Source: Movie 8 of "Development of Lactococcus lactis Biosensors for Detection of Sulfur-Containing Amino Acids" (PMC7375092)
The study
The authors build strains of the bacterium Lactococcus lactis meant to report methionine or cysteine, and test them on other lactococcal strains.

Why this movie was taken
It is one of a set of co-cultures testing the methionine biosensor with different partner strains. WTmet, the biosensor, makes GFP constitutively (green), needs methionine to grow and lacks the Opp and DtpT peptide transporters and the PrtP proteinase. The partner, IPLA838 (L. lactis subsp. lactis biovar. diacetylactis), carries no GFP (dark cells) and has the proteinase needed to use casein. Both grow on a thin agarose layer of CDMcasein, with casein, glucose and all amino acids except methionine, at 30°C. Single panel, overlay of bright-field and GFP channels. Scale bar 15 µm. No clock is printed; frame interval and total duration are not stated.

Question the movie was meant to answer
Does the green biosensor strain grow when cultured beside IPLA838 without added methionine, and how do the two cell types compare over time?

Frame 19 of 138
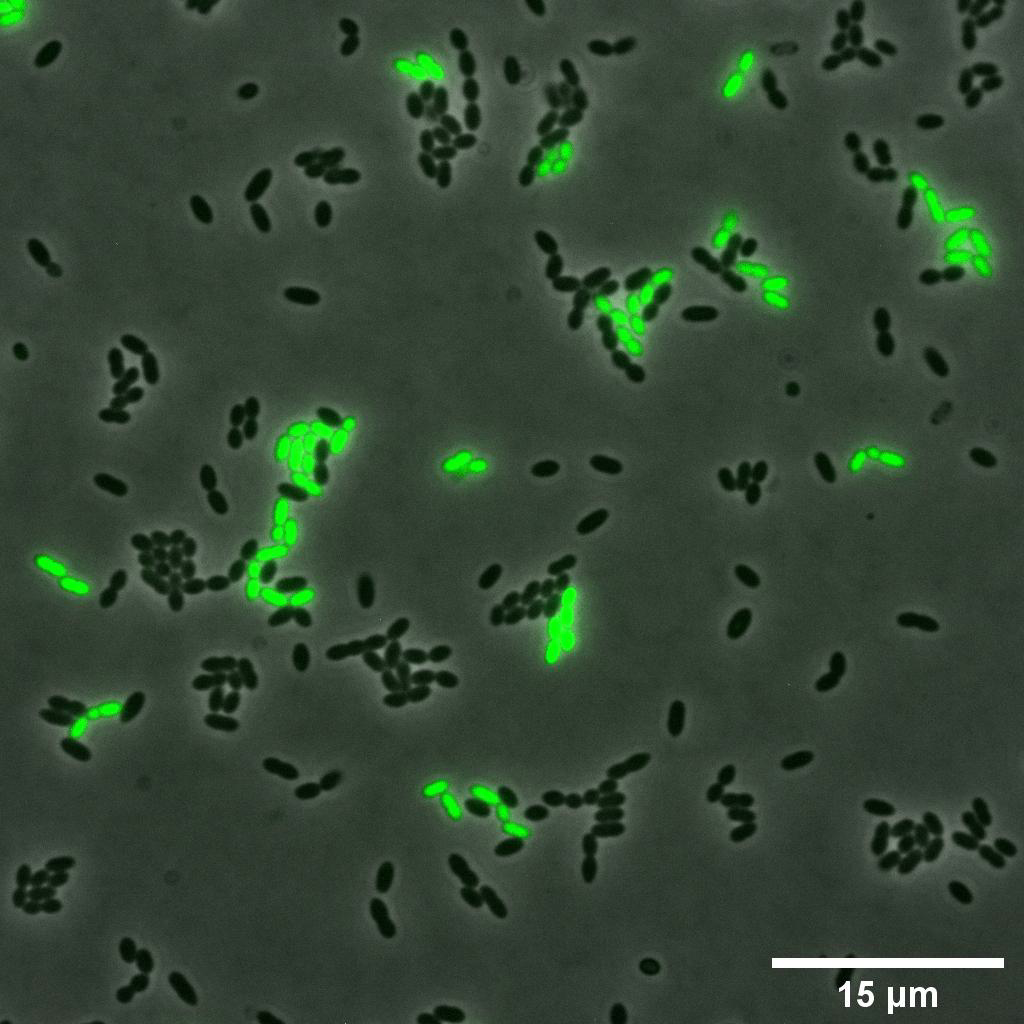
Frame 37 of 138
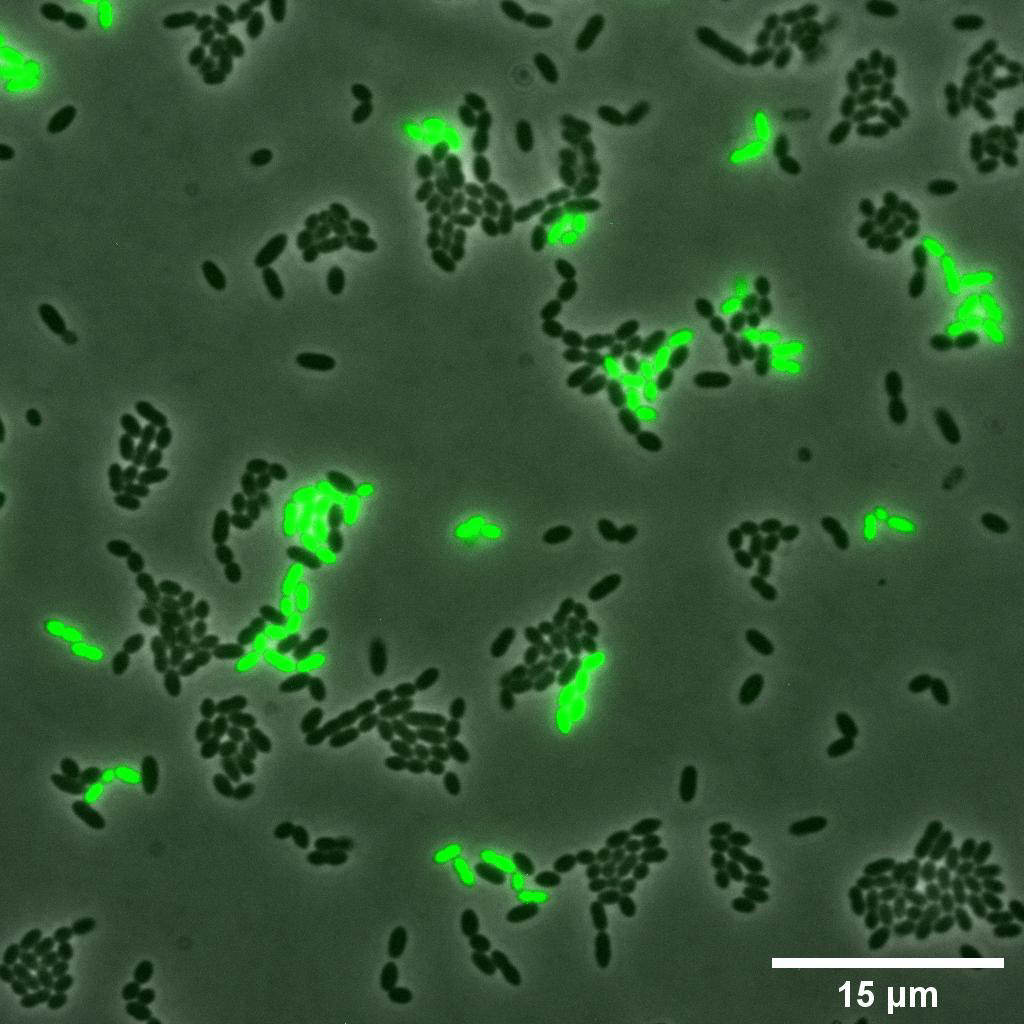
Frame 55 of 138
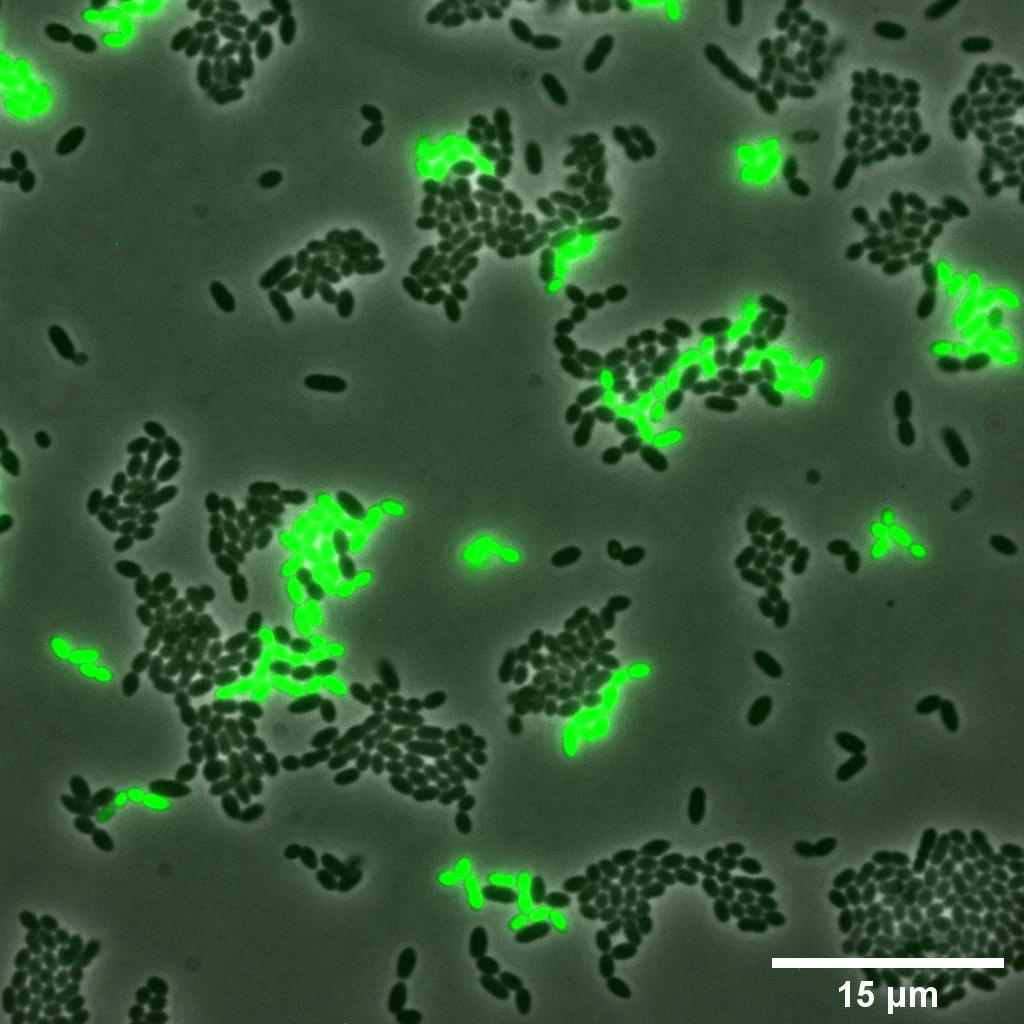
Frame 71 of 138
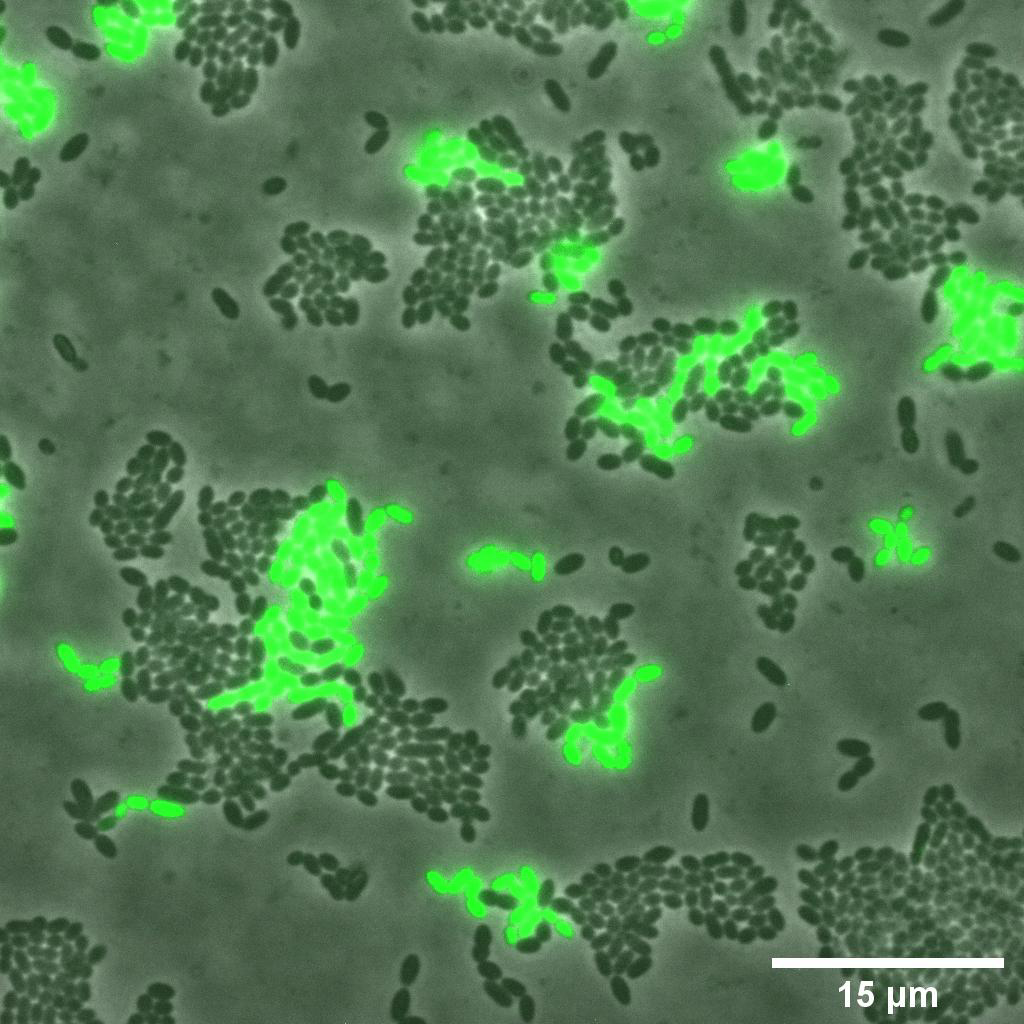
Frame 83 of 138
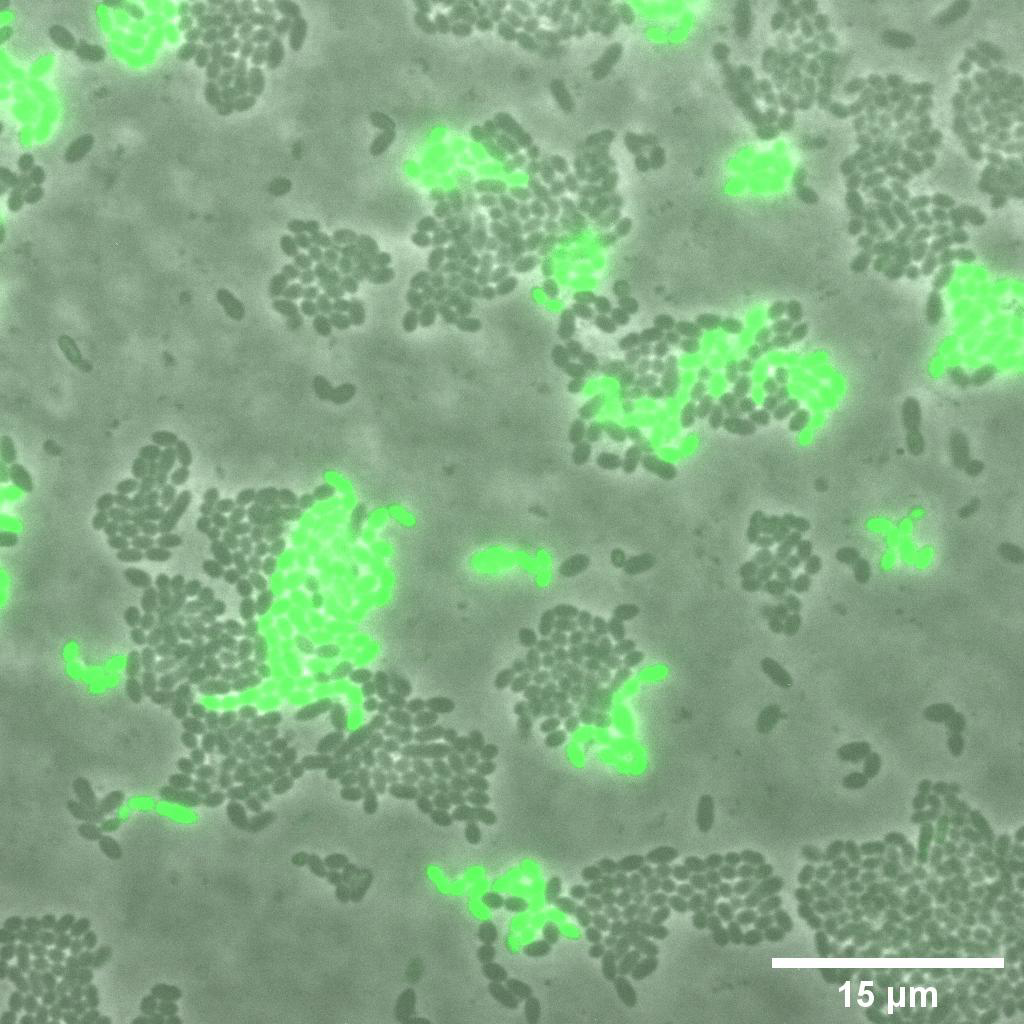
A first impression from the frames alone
WTmet growth has two phases: an early small gain, a near stall, then a field-wide restart. Frames: WTmet gains about one division, barely changes until about frame 33-37, then expands from about 37 to 83 in clusters touching IPLA838 and apart from it. Knowledge: WTmet cannot digest casein and lacks Opp and DtpT, so it depends mainly on free methionine or on small peptides taken up by another route. Inference: a restart at about the same time in separate clusters fits a small diffusible nutrient that reaches a usable level only once enough IPLA838 biomass is present, or is released when IPLA838 slows or lyses. A slow physiological adaptation of WTmet, such as derepressed methionine uptake or residual Dpp peptide transport, would look the same.

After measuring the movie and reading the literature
Sensor bacteria stall, then resume beside weak donor
In one movie, bacteria that cannot make methionine grow for a little over an hour, almost stop for about four hours, then grow again beside a bacterial strain that releases only traces of methionine; eight of nine groups resume within about two hours of each other and an isolated pair resumes last.

The test that would settle this, WTmet alone on the same pad, is not in the paper, and there is one IPLA838 movie. What follows is a firm observation with an untested cause.

WTmet needs methionine and cannot digest casein, so next to IPLA838 it should grow only on what its neighbour releases. The first reader saw a small gain, a near stall and a restart. The pixels bear this out. I corrected drift and measured WTmet cell bodies in bright-field rather than saturating green. Area doubles at a 2.6 h rate until about frame 8, slows to 13.8 h, then speeds up to 6.5 h from about frame 35 (assuming the 10-minute interval printed in Video 7). The middle rate is the lowest in 9 of 9 boxed clusters and 13 of 13 segmented ones; one of the 13 slowed little. Stall depth depends on threshold, 0.03 to 0.11 doublings per hour. Close-ups show nearly fixed cell arrangements from about frame 13-19 to 37. IPLA838 grows through the stall, so it is not a shock to the field. Restarts spread from frame 32 to 51.

Other movies help in part. Beside the non-secretors SK11 and WT PrtP+, WTmet is arrested while partners multiply, though their display rescales and partners plateau at about the time a restart would be due. Beside the strong donor WW4, growth is continuous. NCDO176 is undecided: one measure is flat and then rises, another is steady. IPLA838 is the weakest wild-type secretor in Table 2, 0.003 mM by HPLC. The simplest account is that WTmet spends a reserve, stops, then lives on a trace of IPLA838 methionine, about 70%.

What times the restart is open. Accumulation is first choice, about 40%, but IPLA838 area rises only from 1.4-fold to 2.2-fold between frames 13 and 37. More release from slowing IPLA838, or slow uptake adaptation in WTmet, also fit. Local partner density does not significantly predict restart (best rho -0.47, p 0.10) and cluster size does as well.

The paper reports endpoints and secretion, not kinetics; Figure 4 has only 0 and 15 h, and the supplement adds none. Residual growth, then a slow phase before faster growth on released metabolite is known from yeast cross-feeders. This is a new case of a known kind. Deciding tests: WTmet alone, spent IPLA838 medium sampled over time, and pre-starved WTmet.

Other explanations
1. IPLA838 releases more methionine per cell as it slows, or lyses. FOR: its slowing (breakpoints f18, f44) brackets the restart. AGAINST: slowing is gradual; no burst of lysis in the one region viewed closely; SK11 and WT PrtP+ slow and give no visible rescue. About 20%.

2. Slow adaptation of WTmet (Met transporter or BcaP induction, stringent response). FOR: L. lactis raises methionine uptake under starvation. AGAINST as sole cause: no restart seen beside SK11 or WT PrtP+, but those pads may be exhausted before a late restart could show, so this is weak. About 25% as main timer.

3. Residual peptide uptake through Dpp, which WTmet retains. AGAINST: 2 of 2 proteinase-positive non-secretors do not rescue it in the usable window; strain-specific peptides are not excluded. About 8%.

4. Artefact of bloom, saturation, gain or focus. Against: the background step near f23-25 shifts area about 4%; red-channel arrangements show the same phases; all nine threshold pairs agree in direction. About 4%.

5. Global temperature or settling shock. Against: IPLA838 grows through the stall. About 3%.

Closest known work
PMC6402699 (opened at matched passages), nearest: starved yeast auxotrophs show hours of residual growth on stores, and a two-strain cross-feeding community grows slowly at first (lag) and then faster on partner-released metabolites; also on agarose. DIFFERS: yeast, mutual exchange, other metabolites. Left as new: the same sequence in a one-way lactococcal pair with a weak natural donor, per cluster.

PMC7375092 (source, opened): same movie, endpoint growth only.

PMC7058034 (opened at matched passages): L. lactis methionine uptake and starvation regulation in monoculture; no coculture stall and restart in the passages read.

PMC10976475 (opened at matched passages): one-way rescue of a purine auxotroph by a leaky partner; no arrest and restart in the passages read.

PMC7163014 (opened in full): amino acid-secreting lactococci; no kinetics, IPLA838 not included.

PMC3400592 (not opened, abstract opening only): auxotrophic E. coli amino acid sensors.

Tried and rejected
Registration with an unsupported library option failed; plain cross-correlation used instead. Fixed green thresholds were dropped as the main measure because of bloom and saturation. Video 7: dark-body area looked like a stall (2505, 2343, 1996, 1868, 1721, 1617 px at f13-43 at the higher threshold; 3171 to 2855 at the lower, then 3316-4566 at f49-61), but this field was small and dim cells are misclassified; green area showed steady growth, and zooms show some pairs dividing little before about f37. I leave Video 7 undecided; deciding needs cell counts, not done within the call limit. Video 11 early growth is inflated by GFP crossing the threshold. Falls in control curves after display rescaling are not read as biology. Local-density and size correlations were not significant. WTmet alone is not available.

